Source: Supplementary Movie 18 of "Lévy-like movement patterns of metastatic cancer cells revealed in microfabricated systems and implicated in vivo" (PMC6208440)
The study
The authors track single cancer cells on adhesive, laminin-coated lines that restrict them to moving left or right, and compare cell lines of low and high metastatic potential. They also inhibit actin regulators and myosin II to test what these do to movement.

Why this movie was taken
It is a long, close view of how cell front and rear behave under treatment. According to the text, it shows MDA-MB-231 human breast cancer cells (highly invasive) treated with blebbistatin (myosin II inhibitor, 10 µM in the text) and NSC23766 (Rac1 inhibitor, 100 µM) together; the file itself carries no treatment label. Single greyscale panel, apparently transmitted light, with no fluorescent marker visible; one cell on a horizontal track (tracks in the study are 20 µm wide). 480 frames, about 5 min apart; the printed clock (h:min:s) runs from 0:00:00 to 39:54:57. Scale bar 50 µm.

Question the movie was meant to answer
Under this double treatment, how do the two ends of the cell extend and retract relative to each other, and how does the cell move along the track over time?

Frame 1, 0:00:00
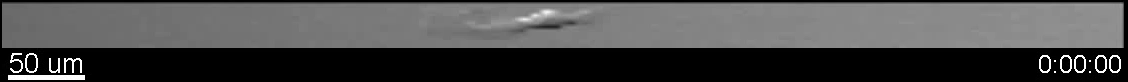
A single MDA-MB-231 breast cancer cell sits on a laminin stripe, gripping it through integrin adhesions and able to move only one way or the other. In a cell like this, Rac1 normally drives Arp2/3-dependent branched actin assembly that pushes out a broad lamellipodium. Myosin II pulls on the actin network, matures adhesions, and detaches and hauls in the rear. Coupling between the two ends lets one act as front and the other as rear. According to the text, this cell has lost much of both activities: blebbistatin blocks myosin II's power stroke, and NSC23766 keeps certain GEFs, such as Tiam1 and Trio, from activating Rac1. The movie therefore asks whether extension and retraction still occur, and stay coordinated, without full push or pull.

At the start the cell is attached and elongated along the track, roughly 115 µm from end to end. Its thick, strongly refracting body, which probably holds the nucleus, lies toward one end and tapers to a short tip there. On the other side a much thinner, low-contrast extension spreads along the stripe. That asymmetry could mean a flat leading edge or a tail that has failed to retract; one frame cannot tell which, so polarity remains open.

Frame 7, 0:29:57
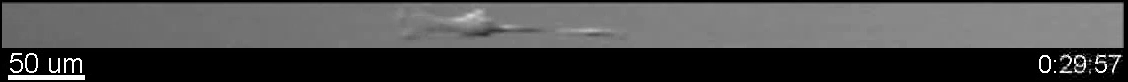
The cell polarizes and moves its body toward the thin extension, which now behaves as the front rather than an unretracted tail; this settles the question left open at the start. The thick body travels roughly 45 µm in 30 min, while the front gains only about 20 µm, mostly between 10 and 20 min, and then holds with a ragged, flared edge.

The opposite end does not follow. As the body leaves, its short tip is drawn into a thin strand still anchored near its original site. By about 25 min the tip has even crept outward some 15 µm, with a slightly thickened end, so the cell lengthens to about 145 µm.

Body transport is therefore uncoupled from rear retraction. Failure to detach the rear fits blocked myosin II. The outward creep suggests residual actin assembly there, perhaps through incompletely inhibited Rac1 or formins. Traction from front adhesions, or dynein pulling on microtubules, could move the body; neither is visible here.

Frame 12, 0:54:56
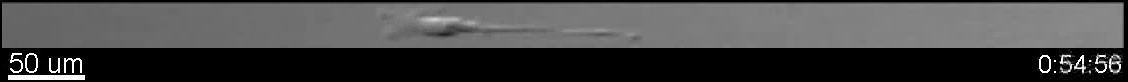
The cell is now extending from both ends at once, so it stretches rather than translocates, from roughly 148 to 170 µm. The flared front resumes a steady advance of about 0.5 µm/min, gaining about 12 µm. Protrusion therefore persists under Rac1 inhibition, probably through residual Rac1 activity or Rac1-independent actin assembly.

The body follows about 20 µm, slower than before but still faster than the front, closing the gap between them. It also changes from an irregular mass to a smooth spindle aligned with the track, as might happen if tension along the cell draws it out.

The rear tip holds until about 40 min, then pushes outward another 10 µm, ending in a small, slightly bent tip. Passive stretching by the departing body cannot explain movement away from it, so this end is probably protruding actively on its own adhesions. With myosin II blocked, the cell apparently cannot turn frontward body movement into rear retraction, or keep the trailing end from behaving as a second, weaker front.

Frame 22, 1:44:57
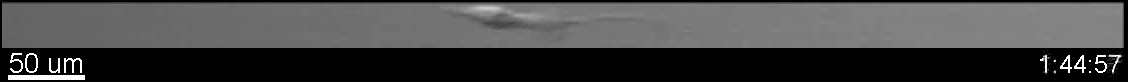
The cell loses its front and pulls back toward its former rear. The flared edge collapses first, retracting about 20 µm by 1:05 while the body stays put and a faint fringe appears on its strand side. Within the next 5 min the front retracts another 25 µm, and the body rounds up and shifts about 20 µm toward the anchored strand, then slows. The strand holds throughout, so the cell shortens to roughly 120 µm.

This fast release suggests that front adhesions failed and stored elastic tension, perhaps with residual contractility, recoiled the body toward the better-anchored end. The earlier retraction failure was therefore not a general inability to retract. Mitotic rounding is less likely, because the cell respreads within about 20 min without dividing.

From 1:20 to 1:45 the cell re-extends at both sides of the body: a narrow process regains about 15–20 µm toward the old front, and a thin fan spreads along the base of the strand. The body barely moves, so polarity is contested again rather than cleanly reversed.

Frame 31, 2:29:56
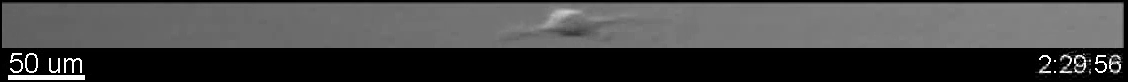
The cell repeats its collapse and recoil, now more completely. Between 1:45 and 1:50 the process re-formed at the old front retracts about 40 µm and the body jumps about 20 µm toward the anchored strand. It slows after that, and by 2:00 the fan at the strand's base is gone and the body is nearly spherical, held by the strand alone. The fast-then-slow course again suggests adhesion failure and elastic recoil, with the strand as the surviving anchor. Residual myosin activity could add to the pull.

By 2:10 a new thin process has grown about 20 µm from the bare side, while the strand appears slightly shorter. By 2:20 a faint extension lengthens the strand side too, restoring about 115–125 µm overall. The body barely moves meanwhile, probably because the two sides balance. Protrusion thus restarts readily, but neither end becomes dominant. The two recoils together have carried the body back about 80 µm, slightly farther than the 65 µm it had advanced, so vigorous movement has yielded little net migration.

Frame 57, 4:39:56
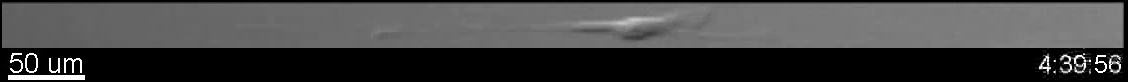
The cell no longer collapses as a whole. It grows from both ends and stretches from about 110 to 250 µm, counting a faint terminal thread. One end becomes a long strand tipped by a small foot, which advances about 80 µm at a fairly steady 0.6 µm/min. The other forks into two narrow branches, nearly a track width apart by 3:55. One then withdraws about 30 µm by 4:20 and partly regrows, while the other persists as a fine thread reaching farther out.

The body flattens, then moves about 45 µm toward the forked end, mainly between 2:50 and 3:35. It stalls until 4:20 before shifting again. The foot advances in the opposite direction throughout, including during the stall, so it is probably crawling actively rather than being left behind. Weak contractile coupling, as expected with myosin II blocked, could let both ends act as fronts. Narrow tips instead of a broad lamellipodium fit reduced Rac1 activity; formin-driven actin and microtubules may sustain them, but neither is visible.

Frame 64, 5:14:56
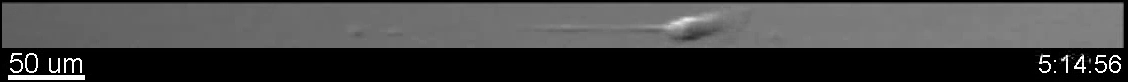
The cell transports its body toward the forked end while its opposite foot keeps crawling away. The body barely moves until 4:50, then jumps about 20 µm by 5:00, becoming compact and losing the thick cone at the base of its strand. It then slows and draws out again toward the front. This probably reflects release of adhesions around the body, letting tension from the forked end pull it forward without freeing the distant foot.

The fork is resolving. One branch advances about 25 µm and broadens ahead of the body, while the other's thread fades to a faint remnant near its tip, so the ends of this side now compete less.

The foot gains about 15 µm, mostly after 4:50, and a second small spot appears behind it, perhaps another adhesion site. The strand can no longer be traced all the way to these spots. It may be too thin to see or may have broken; continued advance fits active crawling either way, even as a detached fragment.

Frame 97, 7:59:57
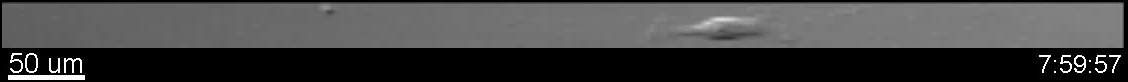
The cell breaks its long strand and then reels part of it back in. The strand thins as the body moves about 20 µm away by 5:40, and by 6:15 a gap of some 60 µm separates the cell from a visible strand piece. From 6:25 this piece gathers into two beads that travel toward the cell. The farther one covers about 40 µm from 6:55 to 7:15, roughly 2 µm/min, and joins the flare the cell has spread on that side. An unseen thread probably still tied the beads to the cell, so the strand likely broke farther out, short of the foot. The foot moves another 25 µm outward by 6:10, then becomes a compact dot that only wanders, consistent with an anucleate fragment that crawled briefly before its actin activity ran down.

Losing that end does not commit the cell to the other. While a thin process lengthens about 40 µm toward the old forked side, the body drifts back about 20 µm and draws its strand-side flare into a process. The forked-side process shortens by 7:30, leaving a faint piece that was probably shed too. Between 7:35 and 7:40 the strand-side process collapses by about 30 µm. The body has returned about 20 µm by the end, as a spindle spanning about 90 µm with its faint fans. With weak myosin II pull, rupture probably substitutes for rear detachment, without establishing lasting polarity.

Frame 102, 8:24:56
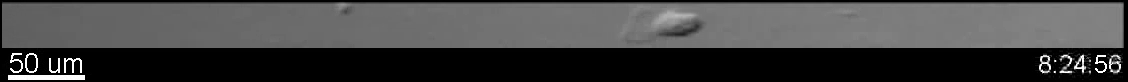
The cell releases one end whole and takes a real step toward the other, on the side where it earlier lost its strand. First both ends extend. A thin fan facing the shed foot advances about 0.7 µm/min and widens to roughly the track width, while the opposite end grows into a tapered tip, stretching the cell to about 120 µm by 8:15. That tip draws back about 10 µm by 8:20. Within the next 5 min the rest retracts about 60 µm, the body jumps about 35 µm and rounds up, and the fan still edges forward.

The fan was thus probably the firmer anchor, and failing adhesions let stored tension, perhaps with residual contractility, recoil the body toward it. No new fragment is visible, so rupture is not the only way this cell frees a rear. A track-wide fan also suggests that some branched actin assembly persists despite NSC23766. Whether this front lasts is open.

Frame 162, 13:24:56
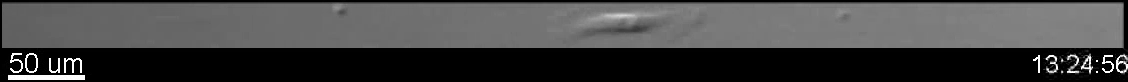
The cell keeps cycling between spreading from both ends and letting one end go, and the fan facing the shed foot does not hold as a lasting front. It leads for another half hour, with the body following about 35 µm. By 9:05 it has vanished, an extension grows on the other side, and the body drifts back about 30 µm. By 10:10 thin fans at both ends span about 90 µm. Within the next 5 min the end away from the foot retracts nearly 50 µm and the body jumps more than 20 µm toward the foot; a smaller release at 10:45 takes it farther. The foot-side fan then runs about 50 µm ahead until that end fails too, at 11:45. It draws in about 45 µm, and the body moves nearly 50 µm back by 12:10.

By the end the cell is again a spindle of about 100 µm with thin fans at both ends. Each release carries the body toward the end that held, as expected if protrusion loads tension until one end's adhesions fail. The survivor then leads for tens of minutes before it fails in turn. Repeated rounding without division argues against mitosis. Roughly 200 µm of body travel yields only about 35 µm of net displacement toward the foot.

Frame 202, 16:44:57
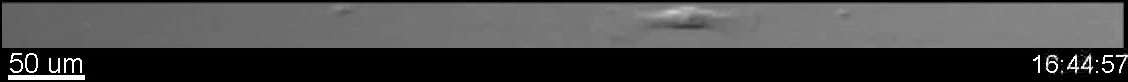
The cell keeps switching its front, but this time it gains ground toward the nearer of the two small stationary spots, probably shed remnants, on the track. Both ends first stretch it to about 120 µm. Between 13:45 and 13:50 the far end retracts about 50 µm, and the body moves nearly 30 µm behind a track-wide fan that gains about 15 µm. By 14:20 that fan has collapsed too, and the body goes back about 30 µm by 14:35 as a fan grows on the opposite side, so polarity has reversed.

By 15:05 the cell spans about 85 µm with fans at both ends. The far end then lets go again, about 50 µm within 5 min at 15:15, and the body travels some 55 µm toward the near spot by 15:45. The fan ahead of it advances about 30 µm meanwhile, so continued protrusion adds to any recoil. The cell then respreads to a spindle of about 95 µm, including faint fans.

Net displacement is about 40 µm from roughly 145 µm of body travel. No long strands appear, so ends now detach before stretching far. Waning drug action, restoring some contractility, could explain this, but so could weaker adhesion.

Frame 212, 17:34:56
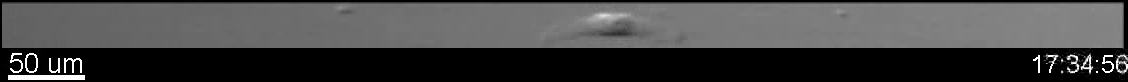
The cell releases the end facing the nearer shed spot, recoils, then respreads from both sides, erasing its recent gain. By 16:55 that end has withdrawn about 60 µm, leaving no visible strand or new fragment, and the body has rounded up about 28 µm away, behind a thin fan on the opposite side. This again fits adhesion failure letting tension pull the body toward its firmer anchor. The fan does not surge forward: its edge fades or draws back by 17:00, while the body creeps another 15 µm or so by 17:10.

The round body then nearly stalls and sends thin processes out on both sides. From 17:10 to 17:35 each end advances about 30 µm, roughly 1.2 µm/min, and the body flattens into a spindle as the cell reaches about 95 µm. Such balanced extension implies that the release left little lasting polarity; protrusive activity restarts at both ends, probably through residual Rac1 or Rac1-independent actin assembly. The body's net shift, nearly 50 µm away from the nearer spot, more than cancels the previous 40 µm gain.

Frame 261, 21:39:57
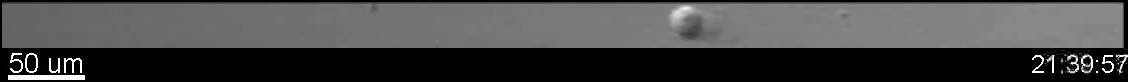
The cell now loses its two ends strictly in turn. Five releases, at 17:45, 18:40, 19:10, 19:45 and 21:25, alternate between the end facing the shed foot, which goes first, and the end facing the fixed spot. Each end withdraws about 25–65 µm within 5–15 min. The body then moves 25–50 µm toward the end that held, usually behind a thin fan. After 19:45, for example, it runs 50 µm in half an hour while that fan's edge gains another 15–20 µm. Protrusion then resumes on the bare side, restoring a two-ended spindle before the next loss.

The end that wins one contest is therefore the next to fail. Adhesion failure and recoil explain the jumps, and further protrusion explains why the body keeps going. Leading does not seem to strengthen an end; without myosin II pull its adhesions may mature poorly, although no adhesions are visible here. About 220 µm of body travel yields roughly 45 µm net toward the fixed spot.

The shed foot itself creeps about 18 µm toward the cell and stops by about 21:30, while the other spot stays put. It may be a still-motile fragment or only loosely attached debris.

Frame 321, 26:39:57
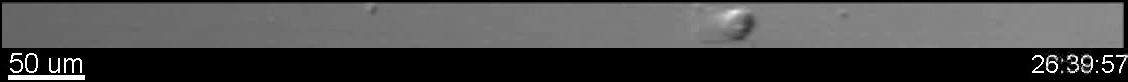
The cell keeps rebuilding fronts and losing them, with some net gain toward the nearer spot. The end facing that spot lets go at 22:15, 24:40 and 26:40, the opposite end at 22:55, 23:25 and about 25:30. Each time the body moves toward the end that held.

The largest step shows that recoil is not the whole story. From 25:00 to 25:25 the front facing the nearer spot advances about 25–30 µm, and the body already follows about 25 µm while a long tail is drawn out behind it. That tail then withdraws some 65 µm within 10 min, and by 25:50 the body has rounded up 60 µm closer to the spot. Front advance thus came before the release that completed the move.

That gain does not last. By 26:10 fans lie on both sides, and by 26:40 the leading one has collapsed by about 30 µm and the body has fallen back about 20 µm. A fan beside a rounded body therefore predicts its direction for only tens of minutes, probably because nascent adhesions seldom mature without myosin II. About 240 µm of travel yields roughly 35 µm net. Both spots stay put, weakening the still-motile-fragment idea.

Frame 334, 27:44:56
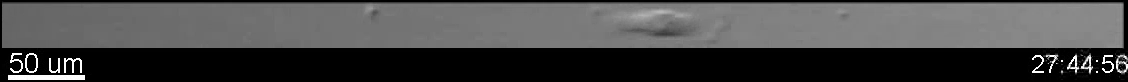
The cell turns its latest release into a persistent run, with front and rear coordinated, before losing its polarity again. From 26:40 to 27:25 the fan facing away from the nearer spot advances roughly 55 µm, about 1.2 µm/min. The body follows about 50 µm in the same direction without reversing, staying close behind it. The rear also keeps up: it tapers into a short tail at 27:00, then withdraws about 25 µm by 27:10 as the body rounds. Because that tail let go while still short, tension probably never grew large enough to dislodge the front, so the front survived with little myosin II pull.

By 27:35 that front has faded, while a new fan extends about 20 µm at the former rear. Both ends then grow, and the body stalls as a spindle of about 90 µm, including faint fans.

The rounded object present from 27:15 to 27:30, some 50 µm behind the already compact rear, drifts along and is gone by 27:35. It is probably passing debris or a floating cell rather than a shed fragment.

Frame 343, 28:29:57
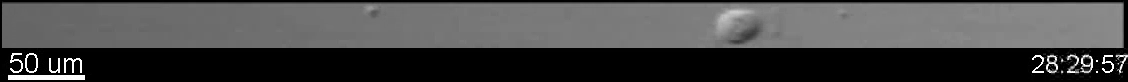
The cell resolves another two-ended stretch by releasing one end and moving toward the other, this time with a front that survives. Both ends are still spread at 27:50, spanning about 90 µm, and by 28:00 the far end has begun to draw in. Over the next 10 min that end retracts about 40 µm and the body shifts about 17 µm toward the shed spot that is now closer. The thin fan on that side stays ahead and edges forward, which again suggests that it was the firmer anchor.

The body does not then slow as in the early recoils. It advances another 28 µm by 28:30, about 1.4 µm/min, while its blunt wedge is absorbed and it rounds up. The fan gains about 15 µm until 28:20, then stalls, so the body closes on it. Sustained travel after release probably needs continued traction from front adhesions as well as stored tension. The persisting fan makes this look like loss of spreading, although a single round view cannot exclude mitosis.

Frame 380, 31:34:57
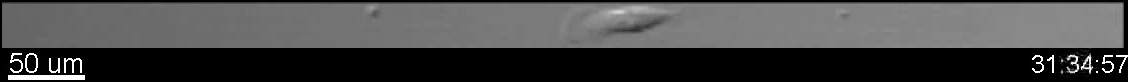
The cell loses the front that had just survived, then makes a larger move the opposite way, away from the nearer spot. By 28:55 the body has backed off about 28 µm and elongated without dividing, so its earlier rounding was not mitosis.

From then until 30:00 the end facing the nearer spot stays put while the opposite side builds a fan that advances about 40 µm in all, roughly 0.7 µm/min. The body first shifts back about 14 µm, then moves about 25 µm toward this fan, drawing out a tail as the cell reaches about 95 µm. Between 30:00 and 30:15 the tail withdraws some 60 µm without visible remnants. The body travels another 50 µm by 30:40 while the fan advances a further 35 µm or so. Continued protrusion, not only recoil after adhesion failure, therefore probably carried the cell.

That polarity fades too: a fan grows at the former rear, the body returns about 25 µm by 31:25, and the cell then spreads from both ends. About 155 µm of travel yields roughly 70 µm net, unusually effective for this cell.

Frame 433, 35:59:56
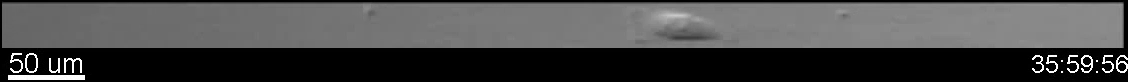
The cell keeps alternating between two-ended spreading and loss of one end, and the losing end switches every time. The tapered end facing the nearer spot draws in about 30 µm by 31:45, sending the body about 25 µm away from that spot. The opposite fan side follows at 32:05, retracting about 30 µm, and the body comes back about 45 µm by 32:30. After a spindle of roughly 95 µm near 33:10, the near-spot end withdraws about 50 µm in steps from 33:15 to 33:30 and the body shifts some 40 µm. At 34:50 the far end lets go in its turn, and the body moves about 50 µm toward the nearer spot by 35:45, before both ends extend again.

The body thus gathers on the surviving end each time, fitting adhesion failure and recoil, and that end is the next to fail. Protrusion still recovers after each loss. Without strong myosin II coupling, the cell probably cannot stabilize either front: about 190 µm of travel yields only 30 µm net toward the nearer spot. No division follows.

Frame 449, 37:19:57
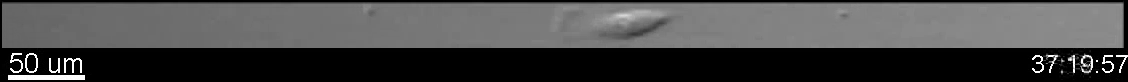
The cell again moves briefly with front and rear working together, loses that front, then starts rebuilding one on the same side. From 36:00 to 36:25 the fan facing away from the nearer spot advances about 35 µm, roughly 1.4 µm/min. The rear first holds and is drawn into a taper while the fan gains its first 10–15 µm. Between 36:10 and 36:15 it then withdraws about 30 µm, and by 36:25 it has come in nearly 50 µm and the body has followed about 35 µm. The front thus gains new ground before and after the rear lets go, so recoil to an existing anchor cannot explain this move alone; continued protrusion and fresh adhesions probably carried it.

By 36:40 that fan is gone and a faint one lies at the former rear, drawing the body back about 15 µm by 37:05. Meanwhile the lost front regrows, and by 37:20 it has advanced about 30 µm beyond its 36:55 edge. The opposite end becomes a slim taper, the cell spans about 80 µm, and the body turns toward the fan again. Protrusive recovery remains intact, but polarity still lasts only tens of minutes. About 60 µm of travel yields some 30 µm net, cancelling the previous gain.

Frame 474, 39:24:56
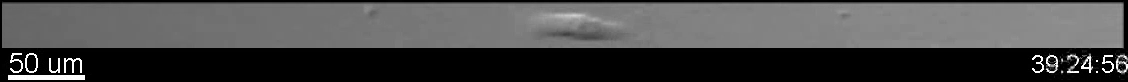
The cell completes the move it had begun, reverses briefly, then rebuilds a front on the same side and gains some net ground. The slender rear taper lets go at 37:25, about 30 µm in 5 min. By 37:40 it has withdrawn some 40 µm and the body has shifted nearly 30 µm, rounding up close behind the fan. The fan keeps advancing until 37:35, by about 15 µm, so this step combines rear release with fresh protrusion.

Polarity then flips. By 38:00 that front has drawn in, a track-wide fan lies at the former rear, and the body has returned about 15 µm. This new fan also fails to last: the cell flattens into a two-ended spindle by 38:45.

Over the next 20 min the original side advances about 20–25 µm, while body and rear follow by roughly 17 µm each, so the ends are coordinated again. The front then stalls and loses its distinct fan. Almost 90 µm of travel yields some 40 µm net. Protrusion thus remains robust after 39 h, whereas front persistence does not, probably because contractile coupling is still weak.

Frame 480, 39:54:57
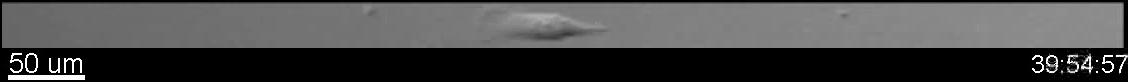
The cell rebuilds a front on the side it had just been following, facing the spot that is now nearer, and moves that way with both ends loosely coordinated. A faint fan reappears by 39:35 and lies about 20 µm beyond the earlier front by the end, although its edge dims around 39:50. The body follows by roughly 20 µm. The rear first edges outward, then withdraws about 15–20 µm, mostly from 39:35 to 39:45. It then holds while the body continues, drawing out into a slender tail. New protrusion combined with gradual rear release explains this step better than recoil alone, and the tail suggests that adhesions there are again resisting detachment.

The movie ends before this front succeeds or fails. Over 40 h, protrusion keeps restarting, while rears break, recoil or occasionally follow. Either end can lead, but rarely for long, probably because contractile coupling is weak. One cell without an untreated comparison cannot separate the two drugs' contributions.

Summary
This MDA-MB-231 cell keeps making protrusions on its laminin track but rarely keeps one end as the front. With myosin II and Rac1 inhibited, residual actin assembly probably drives extension, while adhesions and stored tension decide which end survives. In the first hour the body left an anchored rear, which even crept outward. From about 1:00 to 2:00 the front failed and the body recoiled. By 4:40 both ends had grown, stretching the cell to about 250 µm. Its long strand then broke, by 6:15; a foot crawled on briefly and was left behind, while a nearer piece was drawn back into the cell by 7:20. From 8:25 on, about 30 releases, mostly abrupt, typically about an hour apart, took one end or the other, and the losing end usually alternated. Each sent the body toward the end that held, sometimes as a run behind an advancing fan (26:40–27:25, 30:00–30:40, 36:00–36:25), until that end failed too. Despite being nearly 150 µm from its start at 25:50, the cell finished with its body within about 10 µm of where it began.

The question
The movie answers the behavioural question clearly for this cell, but the mechanism only partly. The two ends extend largely independently, often together (4:40, 17:35), usually at about 0.5–1.4 µm/min. Retraction is mostly abrupt and one-sided, with the body gathering toward the end that holds (1:45–2:00, 8:20–8:25, 16:50–16:55). Either end can fail. Front advance and rear withdrawal are sometimes coupled, so coordination is impaired but not absent. Movement is therefore back and forth: nearly 2 mm of summed body travel gave almost no net migration. Stepwise rear release is not special to the drugs: an untreated cell in Supplementary Movie 1 of the study also draws in its rear in steps, but behind a front that advances for hours. Untreated MDA-MB-231 cells on lanes are also reported to show a spread state with both ends oscillating, besides steadily moving states (PMC11062138). What stands out here is how seldom a front lasts. Adhesions, actin and tension are not visible, and one cell cannot assign effects to either drug.

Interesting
1. The end that wins one contest is usually the next to fail: sides alternated in 22 of 30 successive releases after 8 h, without a regular period. Leading may load or age that end's adhesions, or protrusive activity may trade between ends through tension. Confidence is good for the pattern in this cell, low for the cause. Paxillin and F-actin imaging with traction-force measurements would separate these.

2. The shed foot advanced about 25 µm while its strand was breaking, by 6:10. It may carry a self-sufficient actin and adhesion system. Confidence is moderate to low, since threads too thin to see could have persisted, as the recovered strand piece suggests. Membrane, nuclear and F-actin labels, plus laser cutting of strands, would test this.

3. Extreme stretching and strand rupture occurred only in roughly the first 6–8 h; later ends let go at about 125 µm or less. Another cell under the same treatment, in Supplementary Movie 12, also grows long strands from a compact body. Drug loss could have restored contractility, or adhesion could have weakened. The shift is fairly certain for this cell, its cause is not. Drug replenishment and phospho-myosin and PAK assays would help.

4. The cell rounded many times without visibly dividing in 40 h. Rounding probably reflects lost spreading rather than mitosis, while the cell cycle may be delayed. Confidence is good for the first, low for the second, because slow cycling or a missed failed cytokinesis remains possible. A FUCCI reporter and histone label in treated and untreated cells would test it.

